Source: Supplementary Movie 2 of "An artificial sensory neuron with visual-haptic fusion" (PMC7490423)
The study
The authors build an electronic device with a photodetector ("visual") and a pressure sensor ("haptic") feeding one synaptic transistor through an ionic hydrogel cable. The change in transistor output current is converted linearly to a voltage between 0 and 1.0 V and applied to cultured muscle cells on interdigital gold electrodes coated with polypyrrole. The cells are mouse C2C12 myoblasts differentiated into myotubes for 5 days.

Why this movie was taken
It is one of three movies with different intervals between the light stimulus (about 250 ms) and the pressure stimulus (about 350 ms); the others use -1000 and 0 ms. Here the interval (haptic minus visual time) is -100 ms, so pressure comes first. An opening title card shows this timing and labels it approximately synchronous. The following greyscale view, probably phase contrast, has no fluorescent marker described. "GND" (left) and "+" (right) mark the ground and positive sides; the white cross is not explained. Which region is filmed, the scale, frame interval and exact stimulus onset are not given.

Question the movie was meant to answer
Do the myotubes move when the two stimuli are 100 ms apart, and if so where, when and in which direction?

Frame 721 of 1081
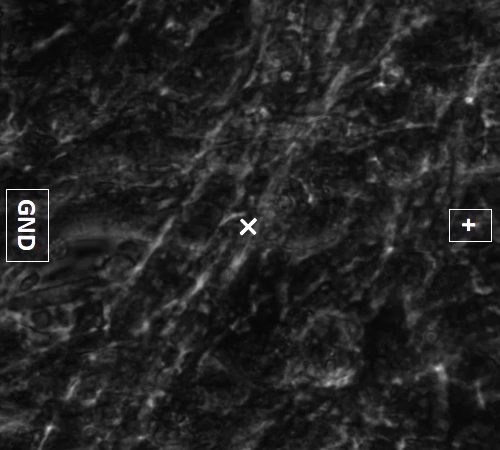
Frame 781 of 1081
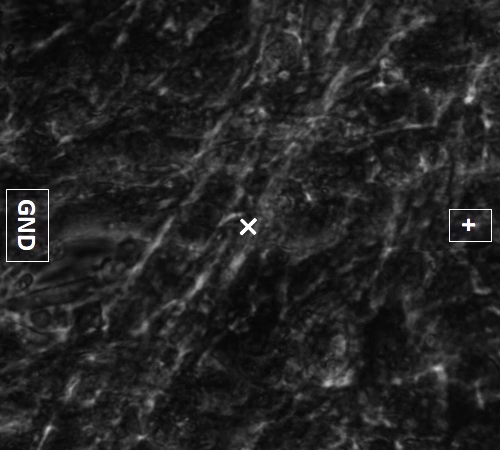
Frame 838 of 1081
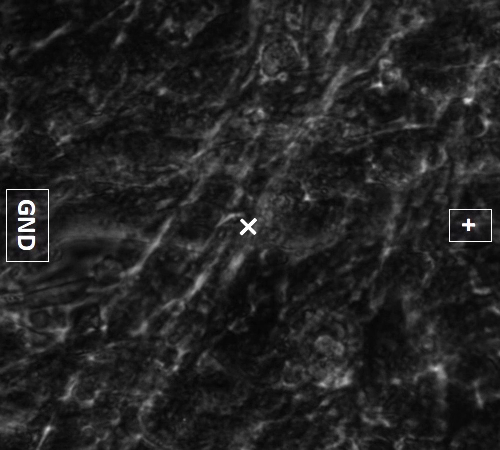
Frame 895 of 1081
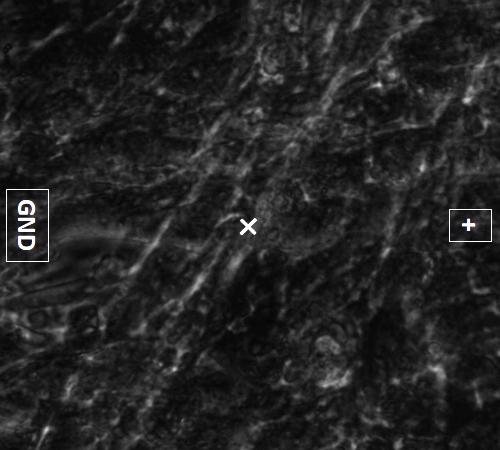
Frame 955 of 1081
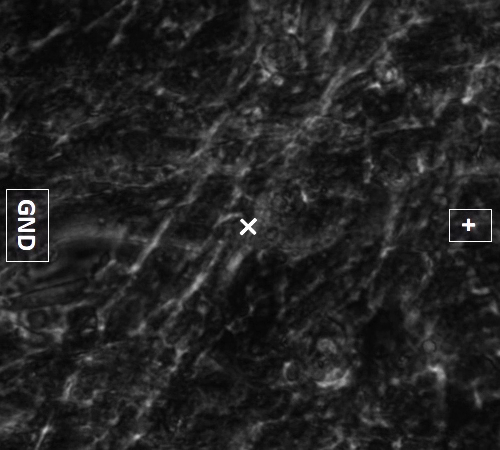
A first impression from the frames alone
Slow, decelerating one-way creep that grows with labelled voltage instead of a twitch. Seen: movement toward ground proceeds without recoil and falls from about 0.2% to 0.1% of the view's width per roughly 60-frame interval. The summary reports almost no net shift at 0.2 V and a larger shift at 1.0 V. Established: one skeletal twitch relaxes as SERCA clears calcium, whereas a loaded viscoelastic layer creeps and slows. Inference: a graded, non-relaxing shift could be sustained contracture, ion-driven polypyrrole volume change, or drift that happens to rank with voltage. Field-independent creep would undermine the neuromuscular reading; a true graded contracture would be an unusual output for immature myotubes.

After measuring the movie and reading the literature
Muscle layer slides toward ground; shortening not detected
In one filmed patch of cultured muscle the layer slides slowly and one way toward the ground electrode in the two higher-voltage movies (2 of 3), as the paper already reports under a steady voltage; the slide speeds up before it slows, and on average the layer does not measurably shorten along its fibres.

What could not be tested comes first: these files hold no inhibitor, fixed-cell, reversed-polarity or randomised control and no fixed marker, so the cause of the motion is open. I also did not measure single myotubes, and everything rests on one field of one culture.

Does the muscle layer creep rather than twitch, and does the creep follow voltage? In 2 of 3 movies it creeps. All three show the same field in frames 721-1081. Tracking 52 patches gives a median shift toward ground of 4.5 px at 0.6 V and 6.5 px at 1.0 V, against a wander below 0.5 px at 0.2 V. No recoil is seen. But the motion is not simply decelerating: it starts slowly, peaks and then slows (1.0 V: 0.21, 0.35, 0.30, 0.21, 0.11, 0.11% of width per 60 frames), and a sigmoid fits better than a saturating exponential. A layer creeping under an abrupt load should be fastest at the start.

The contrast with a twitch loses its force once the supplement is read. Voltage was held for 3 min at each level and speed averaged over three one-minute steps. The paper reports motion from positive to ground, rising with voltage, and calls it migration above 0.4 V (Fig. 3). So the main content is in the source paper. My 1.0/0.6 V speed ratio, 1.43, agrees with its plot (about 1.4), suggesting a sped-up 3 min record (inference).

The paper says the myotubes 'shrink'. In 2 of 2 moving films, mean strain along the fibre axis is indistinguishable from zero: +0.6e-3 (95% -0.6 to 2.6) and +0.2e-3 (-1.7 to 2.1). A synthetic 0.5% shortening was recovered. The motion runs about 30-40 degrees off the fibres. This favours transport, perhaps by muscle near the ground electrode, over shortening in view. Against it: fibre alignment is weak (0.24), so shortening cells may be masked, and across-fibre stretch is not ordered by voltage (2.1, 6.6, 3.2e-3).

Drift is not excluded: no fixed object was identified. Against it, three regions move toward ground from three sides. Galvanotaxis is some 30 times too slow by a fibroblast slope. Polypyrrole can displace cells by about 8 um, but a thin film moving a millimetre-scale sheet is unlikely (inference).

Verdict: partly right, mostly published, with 'decelerating' needing correction. New here are only the slow start and the undetected mean shortening. Fixed cells, reversed polarity, random voltage order, blebbistatin and a substrate marker would decide.

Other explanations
1. Sustained contracture of myotubes in view (authors' 'shrink'; 17%). For: larger at higher voltage, toward GND, lasts under DC. Against: no mean fibre-axis shortening; motion oblique to fibres. Not tested: single cells, blebbistatin, calcium.
2. Contraction over or near the GND electrode pulling this area: one version of the best explanation, about 25 of its 50 points. For: greater displacement nearer GND. That area is dark in Fig. 3c; untested.
3. Stage or thermal drift (16%). For: mostly translation, one field, order of voltages not stated, no fixed reference in view. Against: arrows for three regions run right, down and left, all toward GND; displacement varies across the view; 0.2 V does not drift. Not shown that the regions were recorded at once.
4. Polypyrrole volume change (8%). For: PPy wires in culture displaced cells by about 8 um, with slowing (PMC13097529). Against: film here made in 3 min at 0.8 mA/cm2, probably below 1 um thick (my estimate); the inferred shift is 15-21 um over a millimetre-scale view, with a slow start.
5. Galvanotaxis (3%). Fibroblast slope 2.3 um/h per V/cm plus 0.7 (PMC4598171); about 5 V/cm at most, assuming a 2 mm gap, gives about 0.2 um/min, some 30 times too slow. Single cells, another cell type.
6. Single twitch (<2%). The rest: electro-osmotic flow, detachment or bubbles, untested.

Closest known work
Nearest: PMC7490423 (the source, opened): same recordings, speed toward GND rising with voltage under 3 min DC. Left as new: only the slow-start time course and the absence of mean fibre-axis shortening, both from one field.
PMC13097529 (opened): polypyrrole actuator displaces cells about 8 um and slows; wire geometry, NaDBS or culture medium, -0.7 to +0.3 V. PMC4598171 (opened): DC galvanotaxis of fibroblasts to the cathode, far slower. PMC13394671 (opened, passages): 54 C2C12 studies, mostly 2 ms pulses, 1 Hz, 10-20 V; no DC creep in passages read. PMC3534077 (opened, mostly abstract): C2C12 contracting to 50 V, 3 ms, 1 Hz pulses. PMC5738366 (abstract only): cells on polypyrrole interdigitated electrodes, differentiation endpoint. Searches found no paper testing whether the source's motion is active shortening; openly licensed papers only.

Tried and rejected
First tracking run failed on a library argument, redone with own correlation. Scale by matching the movie to the title-card thumbnail failed (scores above 1); not used. Search for features that stay fixed while the sheet moves: 5 of 1,062 (0.6 V) and 3 of 1,105 (1.0 V) small patches moved less than 1 px in x, with modest correlation, probably mismatches; so stage and tissue cannot be separated this way. Recoil between movies: Movie 3 starts about 1 px toward + of Movie 2's end, but strain does not reverse and the view may have been re-aligned; no recoil claim. Plain exponential or power-law creep fits worse. Not run: strain myotube by myotube.

